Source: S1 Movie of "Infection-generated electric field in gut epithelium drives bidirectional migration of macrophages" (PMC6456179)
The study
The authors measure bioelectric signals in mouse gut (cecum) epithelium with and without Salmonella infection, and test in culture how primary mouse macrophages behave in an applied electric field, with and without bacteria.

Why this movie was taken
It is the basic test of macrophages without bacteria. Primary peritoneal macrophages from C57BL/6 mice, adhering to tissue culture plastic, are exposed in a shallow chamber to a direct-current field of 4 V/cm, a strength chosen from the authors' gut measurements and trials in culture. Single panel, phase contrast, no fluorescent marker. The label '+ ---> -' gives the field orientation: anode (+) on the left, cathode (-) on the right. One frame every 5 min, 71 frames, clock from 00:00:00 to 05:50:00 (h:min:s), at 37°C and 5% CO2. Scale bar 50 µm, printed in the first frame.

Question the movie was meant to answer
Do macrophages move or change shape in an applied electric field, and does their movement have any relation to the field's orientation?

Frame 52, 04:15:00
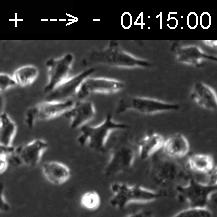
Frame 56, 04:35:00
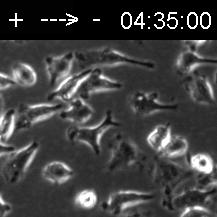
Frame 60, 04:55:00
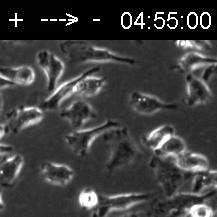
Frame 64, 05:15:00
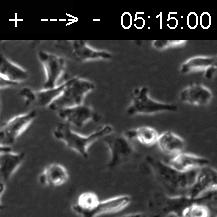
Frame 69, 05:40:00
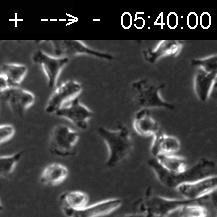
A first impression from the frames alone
Phase-bright vesicles appear in a macrophage as its fan collapses, then fade: possible macropinocytosis competing with migration. Seen: the broad anode-side front breaks into ruffles and knobs (about 04:20-04:35). One or two refractile spots then show in the head. A single spot is brightest at 04:40, two are visible at 04:50-05:00, and they dim by 05:10-05:15. The cell becomes a smooth teardrop without a fan (04:55) and regrows protrusions only as the spots fade. Established: macrophages form phase-bright macropinosomes from ruffles, which shrink over minutes, and in dendritic cells and Dictyostelium macropinocytosis can oppose migration. Inference: the front may have been lost because its membrane and actin went into closing ruffles, which is an alternative to the notes' 'adhesions failed under tension'. Lipid droplets or refractile granules moving through focus are also possible.

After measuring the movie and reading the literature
Vesicles appear after a macrophage's front pulls back
One macrophage in an electric field gains bright, probably fluid-filled vesicles that fade over about half an hour, as drinking macrophages commonly do, but its front pulls back before they are seen, so the idea that drinking cost it its front is not supported.

No tracer, marker, fast sampling or no-field control exists for this movie, so what the spots are and what caused the front loss are both untested. What follows is one cell, compared with three others picked by eye.

The bright bodies are real. The macrophage near the centre-right has no compact bright spot in its head until 04:30, when a dark ring with a pale centre stands in its ruffling front. Five minutes later a bright spot lies there; it saturates at 04:40-04:50, is joined by a second, and the pair dims to near nothing by about 05:20. Apparent width falls from about 3.7 to 2.4 µm, though not smoothly, and saturation inflates the early values. Frame-wide sharpness does not change.

A ruffling front, a ring, a sudden bright vesicle and a half-hour fade are what macropinocytosis looks like. Macrophages that drink constitutively make phase-bright vacuoles, which shrink osmotically on this time scale. I put this at about 70%. A granule or droplet moving into focus, or an engulfed particle, remains possible.

The second half of the claim, that drinking used up the front, fits the order of events badly. The front pulled back about 9 µm between 04:20 and 04:25, before the ring and ten minutes before the bright spot; at 04:30 the head was still a broad fan. The tail had stalled from 04:15. The cell put out a spike at 04:50, a two-horned veil at 05:00 and a long extension at 05:05 while spots were still bright. Of three pull-backs read in this cell, one was followed by a bright vesicle. Of four spot-bearing cells, one had a pull-back before its spots, two kept a spread front or long arms, and one could not be read.

Two points go against my reading. The tail was slowest, about 1 µm/h, through the vesicle period and partly recovered later. And five-minute sampling could hide the start of cup closure.

The source paper's figure for these cells shows trajectories and fixed actin, and I found nothing in its text on fluid uptake in control cells. Antagonism between migration and macropinocytosis is already published for dendritic cells, through myosin IIA at the front. My searches found no paper on macrophage macropinocytosis in a direct-current field, but nothing here shows that the field matters. A tracer movie at 10-20 s intervals, with and without the field, would settle it.

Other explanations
1. Routine front retraction or adhesion release with incidental uptake afterwards (concerns the cause of the collapse). For: the order of events, and 2 of 3 pull-backs without a bright vesicle. Against: 5-min gaps hide the start of cup closure; slowest tail coincides with the vesicle period. No adhesion marker, so untested. About 60%; the rest undecided.
2. Uptake of debris or a particle. For: compact, saturated spot. Against: no free particle seen beside the front at f53-55, and it fades. About 12%.
3. Lipid droplet or refractile granule moving into focus. For: small grains are present in heads in many frames; frame-wide sharpness cannot exclude a single organelle's movement. Against: saturating brightness, abrupt onset at a ring in the front. About 14%.
4. Fold or halo of an arching ruffle. For: S5 shows a bright patch enclosed between two arms that later opens. Against: here the spots sit within the dark body for 7-8 frames and become compact. About 4%.
5. Frame-wide focus jump or repeated frames: rejected.

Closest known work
Nearest opened: PMC4491822 (passages read): in immature dendritic cells, migration and antigen capture by macropinocytosis are antagonistic, coupled by myosin IIA at the front. Same idea as the first reader's; differs in cell type, microchannels and no field.
PMC4823870 (passages read): constitutive macropinocytosis in human macrophages and dendritic cells; phase-bright vacuoles. Same appearance; no field, no front-collapse timing.
PMC9630563 (passages read): review; macropinosomes shrink osmotically, cell volume back to basal 30 min after M-CSF in work it cites. Similar time course.
PMC8355319 (abstract only): most macropinosomes form by collision of adjacent ruffles.
PMC8919328 (passages read): macropinosome counting in mouse macrophages; methods only.
Searches joining macropinocytosis or uptake with electrotaxis returned no paper on macrophage macropinocytosis in a DC field. Left as new: only the setting, a peritoneal macrophage in a 4 V/cm field, without evidence that the field matters.

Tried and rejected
Two automatic outlines of the target cell failed: the dark-body mask missed thin veils and the texture mask merged with background. Front positions were read by eye on a grid instead, unblinded. A whole-movie round-spot detector recovered the target but mixed with halo hits and cell junctions, so no rate or correlation of vesicle births with front loss is claimed. In the S2 infected panel many hits come from fixed positions over successive frames, so its count is not used. The S2 no-bacteria vacuoles were found by eye, not by the detector.

